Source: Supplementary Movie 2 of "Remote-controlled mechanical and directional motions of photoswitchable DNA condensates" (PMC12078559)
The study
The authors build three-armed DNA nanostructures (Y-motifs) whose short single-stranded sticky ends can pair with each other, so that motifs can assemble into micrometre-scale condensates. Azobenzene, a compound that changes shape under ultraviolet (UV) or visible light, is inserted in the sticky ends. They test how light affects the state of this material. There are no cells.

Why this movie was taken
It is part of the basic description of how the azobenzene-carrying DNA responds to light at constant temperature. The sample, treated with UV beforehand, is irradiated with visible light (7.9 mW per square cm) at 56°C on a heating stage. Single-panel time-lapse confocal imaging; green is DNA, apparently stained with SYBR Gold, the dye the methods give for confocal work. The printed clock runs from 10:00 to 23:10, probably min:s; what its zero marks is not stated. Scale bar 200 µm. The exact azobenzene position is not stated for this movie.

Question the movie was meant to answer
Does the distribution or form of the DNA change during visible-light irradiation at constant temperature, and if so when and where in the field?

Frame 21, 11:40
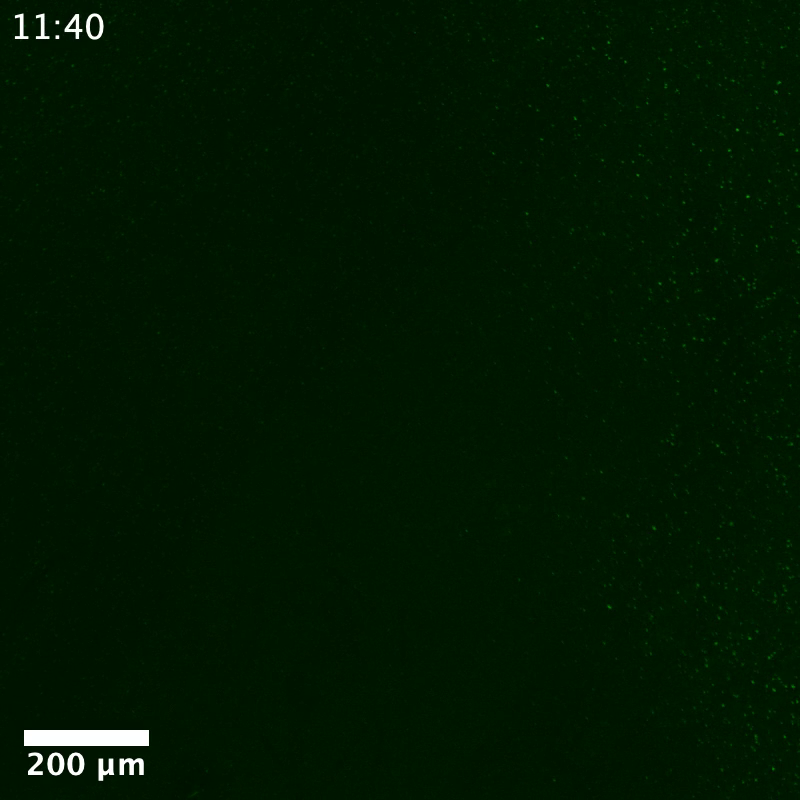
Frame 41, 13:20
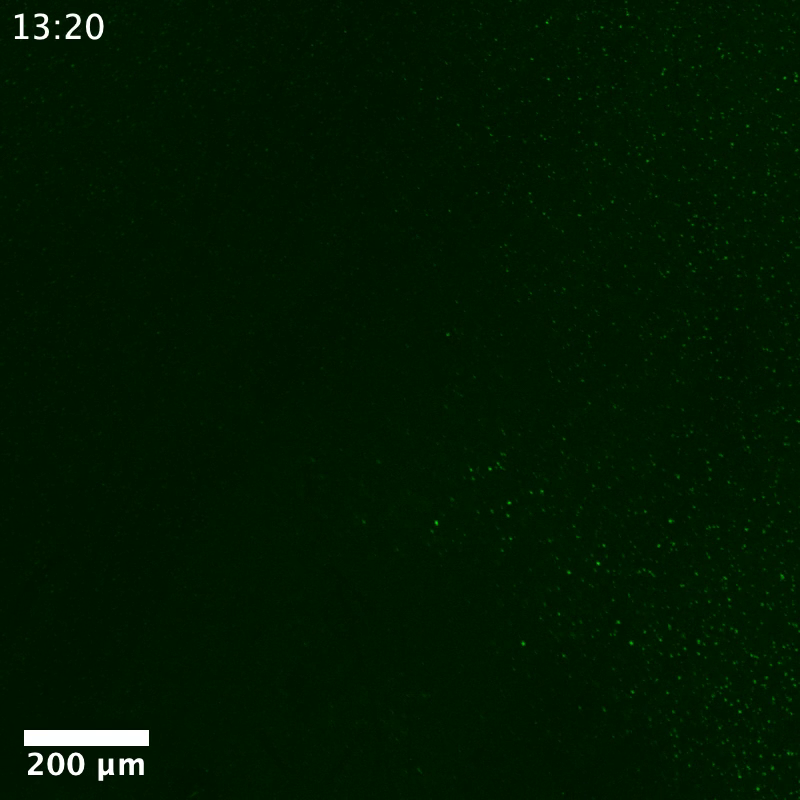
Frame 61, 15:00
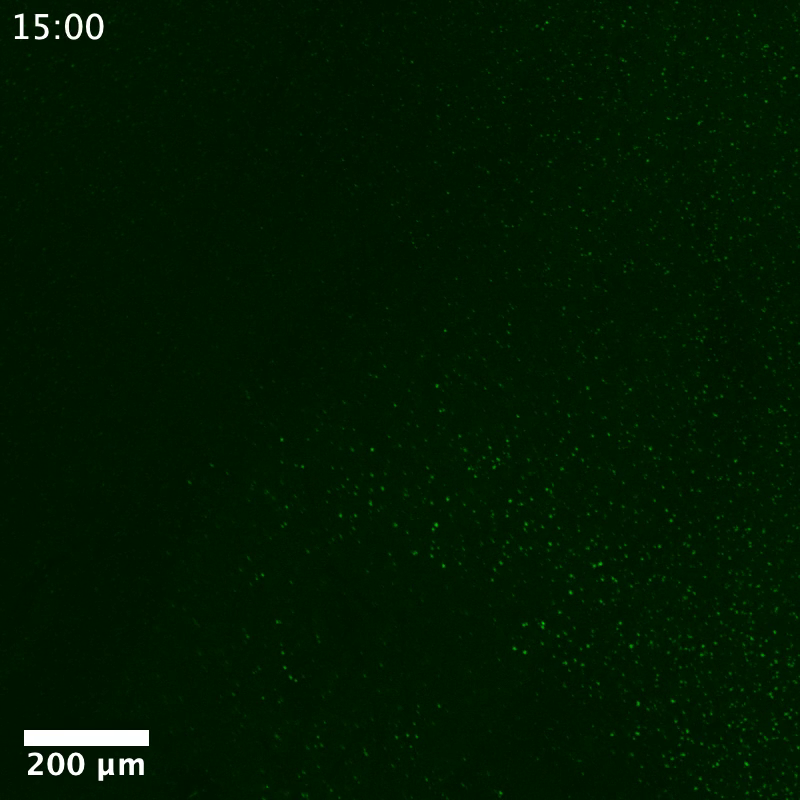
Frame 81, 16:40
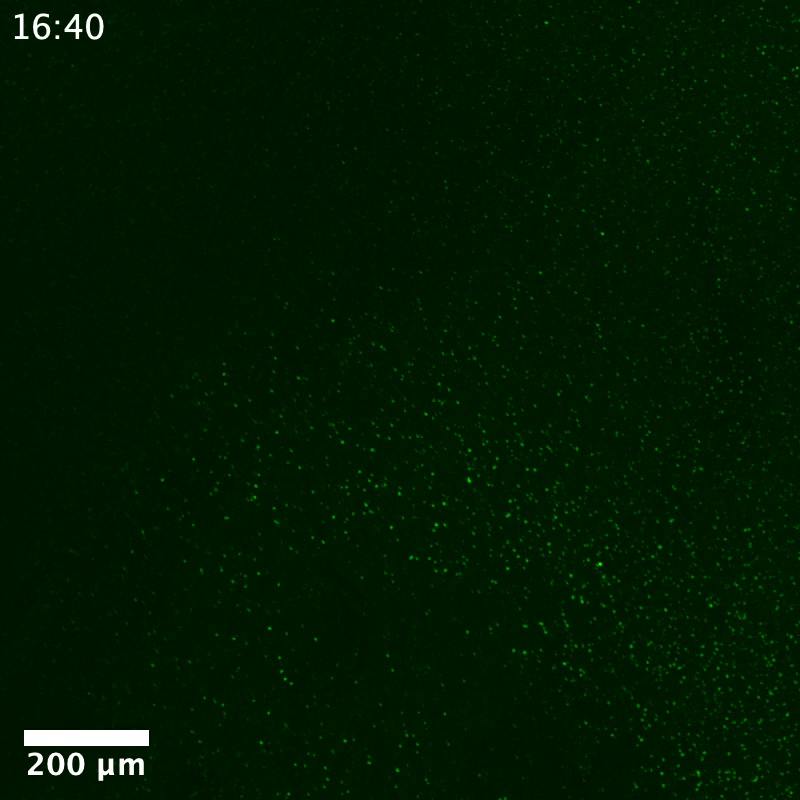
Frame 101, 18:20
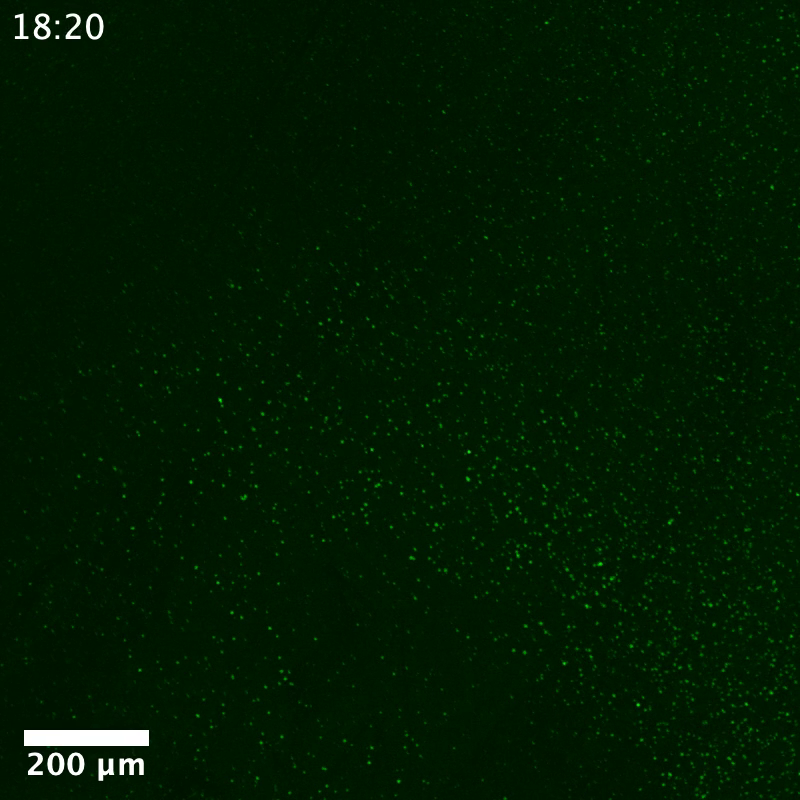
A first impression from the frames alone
Condensates drift outward from a quiet hub, then stop, and this move-then-hold behaviour travels with the populated zone. Seen and measured in the notes: recognisable puncta fan out from near or right of the centre, newly seen ones start dim and moving, and older ones behind them stay in place while some faint neighbours still move. Inference: a flow diverging near the glass, fed from above or below, would deliver condensates that settle and stick. Because some neighbours still move, adhesion explains the halt better than the flow stopping. The cause of the flow (heating-stage convection, light absorption, or a gradient created by assembly) is unknown.

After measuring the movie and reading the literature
Newborn DNA droplets fan outward, then stick
In one movie of DNA re-forming into droplets under visible light at 56°C, many droplets are carried outward from a still point by a slow spreading flow and then stop abruptly one by one and stay put, most likely because they stick to a surface while the liquid around them keeps moving.

The tests that would settle cause (tracer beads, light off, depth stack, DNA without sticky ends) do not exist for this movie, and no other movie repeats the condition with free droplets. What follows concerns one field of one sample.

When azobenzene-bearing DNA broken up by UV is returned to visible light, it re-forms small liquid droplets. The first reader saw droplets fan out from a quiet place and then stop. Both are real. The file holds 80 distinct images. Stationary and outward-moving puncta coexist, and the moving ones fit a simple radial spread in 7 of 7 periods, with almost no rotation, at a median 0.64 µm/s early and 0.36 µm/s late. The background is fixed, so this is motion in the liquid.

Of 3085 tracks, 683 moved and then halted and 17 did the reverse. A simpler linker gave 599 against 3, reversing time turned this round, and displacing the static puncta left 17. In 438 cases the landing spot was empty before; after 93% of 435 halts a near neighbour still moved. Of the halt spots, 588 of 683 were still occupied at the end, and the random scatter fell in all 124 tracks long enough to compare. A stopped current would leave that scatter; sticking removes it. Halting per moving droplet stays at 5-8.5% per 10 s throughout, as if each is caught separately. I therefore favour adhesion to a surface, probably the glass, at 85% for these halts.

Several results narrow the claim. 385 of 981 still-only tracks appear in vacant spots with no seen approach, so some droplets may land from above or form in place. The flow itself slows about 1.8-fold and most neighbours of a halt are already still. 'Starts dim' holds only within long tracks of stoppers, 1.33-fold brightening in 65 of 92 rising, not between moving and still puncta. The populated front crosses the field at about 2.6 µm/s, faster than and partly against the flow, so it is not simply carried.

The flow's origin is untested. This was a 1-mm oil-covered well on a Peltier stage, where thermal circulation is the ordinary guess. The figures and supplements opened do not show the motion. DNA droplets settling on glass and condensates sticking despite BSA are known. What remains is a well-counted but ordinary case of convection, settling and sticking, useful as a caution in reading this movie.

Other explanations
1. Flow stops and the droplets with it: for, 1.8-fold slowing and only 18% of neighbours moving just after a halt; against, moving neighbours at 93% of 435 halts, scatter loss in 124 of 124, halts throughout the movie. 5% as main cause. Neighbours may lie at another height, so a thin stagnant layer is not strictly excluded, but it would not remove Brownian scatter.
2. Mis-linking: null 17 vs 599 real, reversal flips the sign, 438 vacant sites. About 3% of events; under 1% as whole cause.
3. Drift or focus breathing: background fixed. Under 1%.
4. Held by a DNA film or network or at an interface rather than glass: no network seen, but the plane imaged is not stated. 8%.
5. Light or assembly drives the flow (heating, gradients): light is on throughout, no off control; flow is already fastest in the first 2 min shown, before most of the field fills. About 25% for some contribution.
6. Populated front is merely carried by in-plane flow: against, onset crosses the field at about 2.6 µm/s (15 columns), above tile speeds of 1.03 µm/s at most, and opposite to the flow right of the hub. 5%.
7. Still puncta formed on the surface in place: possible for up to 385 of 981 still-only tracks; does not explain the 683 seen to arrive.

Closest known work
Nearest: PMC10275875 (opened): DNA nanostar droplets sediment to the lower glass and may be adhered or kept mobile with BSA. Same: material, settling, sticking. Differs: no flow field or capture counts.
PMC11145189 (opened): BSA/mPEG coating is often insufficient against condensate adhesion; passivated condensates move, anchored ones are arrested. Differs: proteins, no flow.
PMC7248117 (opened): visible light on an absorbing photoswitch drives convection at about mm/s in organic solvent. Differs: about 1000 times faster, no sticking.
PMC13507995 (opened): related group, similar BSA-coated, oil-covered 1-mm wells; passages read mention no flow.
PMC12078559 (source, opened): UV spread mode is also outward, but other chamber, light and cause.
Left as new: only the measured diverging flow plus one-by-one capture in this particular recondensation movie.

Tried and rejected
Drift or zoom. Mis-linking, by displaced-static null and time reversal. One global stop: halts spread over time and radius. Size-triggered halt: hazard 0.056-0.074 across brightness quartiles, weak rise only. Focus jump at landing: intensity 0.97-1.01. Movie 1 as flow control: no free puncta. Pure in-plane transport of the populated zone. My earlier reading that droplets do not brighten was too broad: long tracks brighten 1.33-fold before halting.

